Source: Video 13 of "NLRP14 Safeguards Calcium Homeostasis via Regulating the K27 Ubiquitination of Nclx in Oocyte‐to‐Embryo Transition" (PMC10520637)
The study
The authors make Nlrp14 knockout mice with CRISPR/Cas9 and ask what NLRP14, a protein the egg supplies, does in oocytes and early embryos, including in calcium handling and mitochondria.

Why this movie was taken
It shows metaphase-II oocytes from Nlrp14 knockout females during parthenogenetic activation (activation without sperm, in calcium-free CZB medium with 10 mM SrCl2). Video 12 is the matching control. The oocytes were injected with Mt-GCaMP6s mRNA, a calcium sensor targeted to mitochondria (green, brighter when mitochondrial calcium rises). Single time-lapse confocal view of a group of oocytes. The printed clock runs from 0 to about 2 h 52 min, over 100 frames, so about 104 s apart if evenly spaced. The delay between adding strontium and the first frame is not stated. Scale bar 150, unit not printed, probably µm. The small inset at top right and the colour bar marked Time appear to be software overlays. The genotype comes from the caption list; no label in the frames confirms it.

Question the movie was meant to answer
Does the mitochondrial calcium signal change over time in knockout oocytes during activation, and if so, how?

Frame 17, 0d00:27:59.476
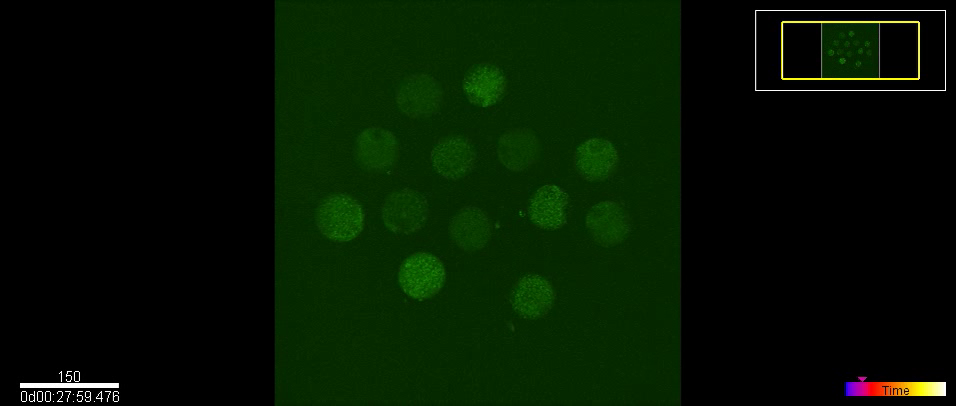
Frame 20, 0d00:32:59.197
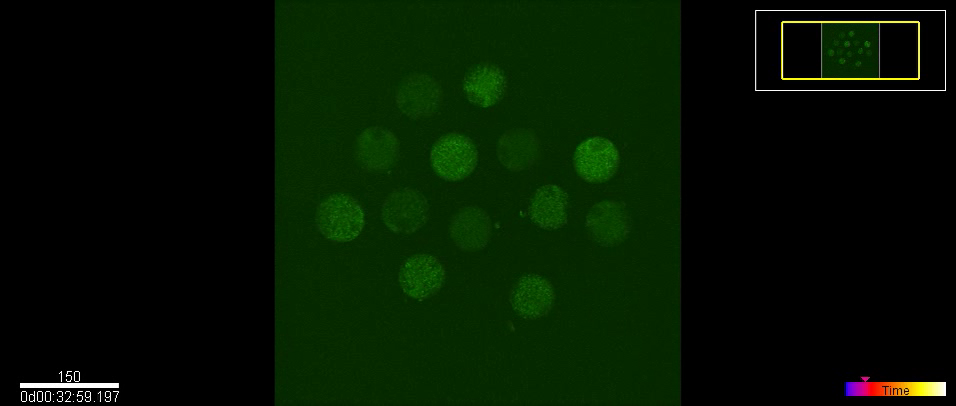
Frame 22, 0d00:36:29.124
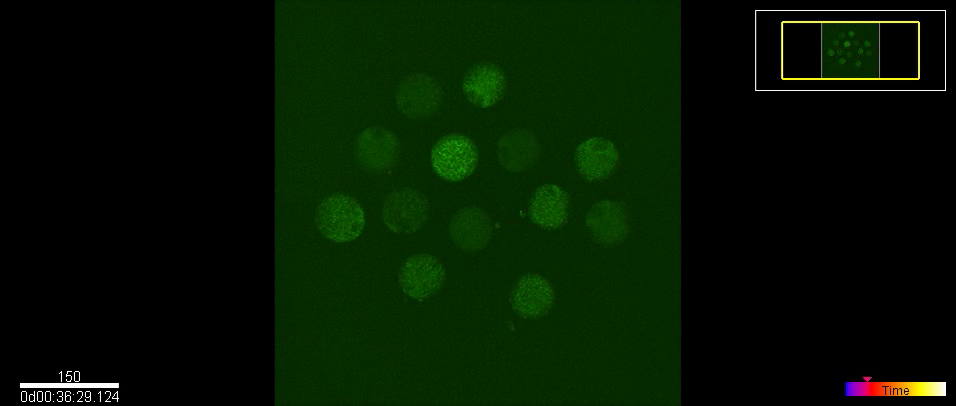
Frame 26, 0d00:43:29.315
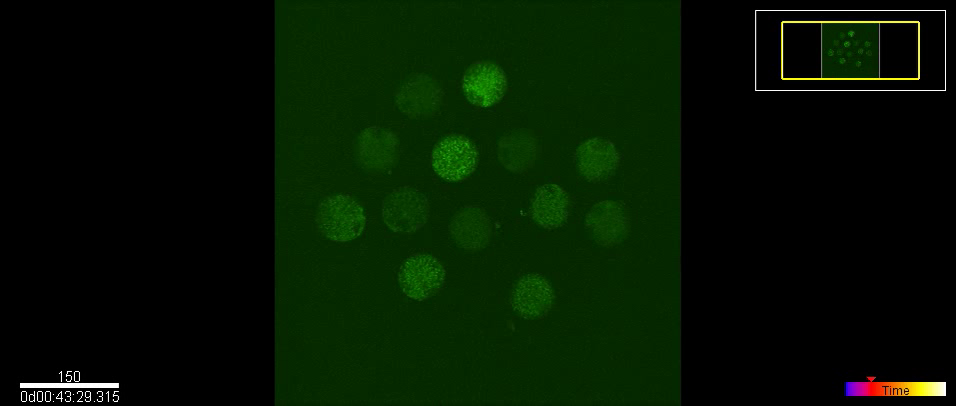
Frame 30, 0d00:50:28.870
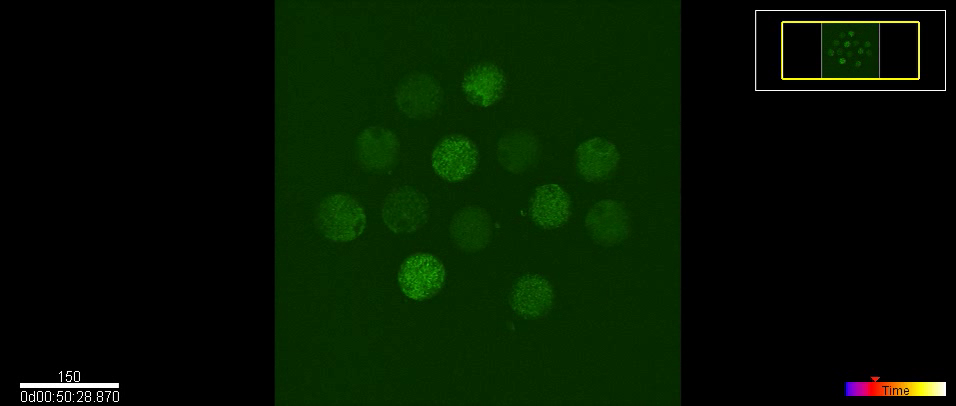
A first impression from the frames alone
Mt-GCaMP6s looks diffuse at the upstroke and turns granular minutes later, hinting at two calcium compartments. Seen: just after an upstroke the lower-left egg is bright and fairly even (about frames 15, 35, 43, 56, 80). A few minutes later, still loaded, it shows sharp bright grains on darker cytoplasm (about frames 37, 45-46, 57-59, 82-83). The central egg is similar, denser at frame 97 and grainier at frame 100. Inference: some sensor may remain in the cytosol and report the cytosolic transient, with the grains reporting the matrix. The abrupt first fall would then be cytosolic clearance and the slow tail true matrix efflux, which changes the kinetic reading in the notes and summary. Alternatives are saturation or out-of-focus glare hiding the grain at peak brightness, mitochondria clustering with each pulse, or compression.

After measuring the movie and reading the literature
Mitochondrial calcium sensor shows two overlapping signals
In most pulses measured, fine grain contrast in the egg dips as the sensor brightens and overshoots as it dims, so the average "mitochondrial calcium" trace mixes a fast, more even signal with a slower grainy one; whether the fast one is sensor left outside mitochondria is untested.

What cannot be decided comes first. There is no matrix marker, no simultaneous cytosolic sensor, no uniporter block and no raw stack in these files, so where the fast signal sits is untested.

What is seen: when an egg fires a calcium pulse under strontium, its sensor does not brighten and dim as one fixed pattern. In the lower-left egg, relative grain contrast dips at the jump (0.187 to 0.169, frames 54-55). Two frames later mean brightness has dropped from 76.6 to 58.7 while contrast has climbed to 0.249 and absolute texture has risen from 12.9 to 14.6. Contrast overshoots in 22 of 24 pulses, but 20 of those pulses come from three eggs. In control Video 12 it overshoots in 48 of 57, so it is not a knockout effect. A cytosolic dye shows the dip but no lasting overshoot (above pre-pulse in 14 of 42). Texture peaks after the mean in 11 of 23 pulses and never before it.

The overshoot is the firm part. The dip is weaker: a proportional model with noise also dips, fully matching the movie at frame 55, but never overshoots, with or without compression. My first account said grains and gaps brighten by nearly equal amounts; that was wrong. The rise is closer to proportional. The first fall is near-uniform in only 10 of 24 pulses, nine of them in two eggs and none of eight in the left egg.

Two components with different kinetics is the natural reading (0.8). Cytosolic sensor could be the fast one: a grain-poor pocket brightens by more, in proportion, than the grains (one egg, one pulse), and the rim expands at 5 of 5 upstrokes without the grains moving outward. But dispersed or out-of-focus mitochondria would look the same. The same group described one persistent and one rapidly oscillating signal with this probe and placed both in mitochondria (PMC7652752). Fig 7B shows little diffuse sensor, and Fig 4G shows no repeated cytosolic oscillation in knockouts, which, if true of these eggs, argues against a cytosolic source. I put cytosolic sensor at 0.4 and two mitochondrial populations at 0.35.

The source paper plots whole-egg intensity and, in what I opened, does not examine texture. New here is a pulse-by-pulse measurement that refines the 2020 description, plus an untested caution about reading the fast fall as matrix efflux.

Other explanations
(a) Two mitochondrial populations: dispersed unresolved mitochondria that empty with the cytosol, and clusters that hold calcium. FOR: the same group described this with the same-named probe; grains are about 3 px, so single mitochondria look even; near-proportional upstrokes fit it. AGAINST: pocket and rim brighten, though out-of-focus mitochondria could do that. 0.35. (b) Matrix sensor saturating at peak. FOR: would flatten contrast. AGAINST: absolute texture SD rises while the mean falls. 0.08. (c) Mitochondria clustering with each pulse. FOR: later pulses are grainier. AGAINST: pattern preserved, r 0.8-0.9 over one frame. 0.06. (d) Noise and compression. FOR: noise reproduces part of the dip, all of it at frame 55; few independently coded frames. AGAINST: neither reproduces the overshoot; original codec unknown. 0.07. (e) Swelling or focus change. FOR: radius change. AGAINST: grains do not scale with it; at falls, where the radius shrinks, fits are 1.00-1.02, the wrong sign for shrinkage and at the 1% limit of the test. 0.04.

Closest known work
Nearest: PMC7652752 (opened in passages), same group, same-named probe, activated mouse oocytes. Same: two types of signal, one maintained for long and coinciding with MitoRed, the other rising and falling rapidly like [Ca2+]i. Differs: both placed in mitochondria; mitochondrial and cytosolic changes called synchronous; no contrast hysteresis or lag in passages read; its figures were not opened. Left as new: only the pulse-by-pulse measurement (dip, overshoot, texture lag in about half of pulses) and the untested possibility of a cytosolic pool. Others opened: PMC4214425, mito-targeted red sensor with cytosolic fura-2 in neurons, slower matrix recovery with CGP37157, no leak described in passages read; PMC8560604, Rhod-2 in maturing mouse oocytes; PMC6240845, egg mitochondria store calcium and move; PMC7429721 and PMC10754276, no Mt-GCaMP result found. Residual cytosolic sensor is an established general caveat; searches 20, 25 and 33 found no paper specifically on it.

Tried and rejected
First crop missed the egg; repeated. Whole-trace correlation of brightness and contrast was uninformative, because slow drift shared by eggs dominates. A uniform first fall as a general rule was rejected: 10/24 here; control median bright/dim drop 1.45 against 1.92 expected, so intermediate. A uniform upstroke was rejected. The later-fall ratio in a check (2.22) is contaminated by following pulses and not used. The grain/0.19 split uses a hand-chosen constant and is illustrative. Knockout-only effect rejected. Clipping rejected. Not run: knockout cytosolic Video 4, full text reading, marker and uniporter tests.

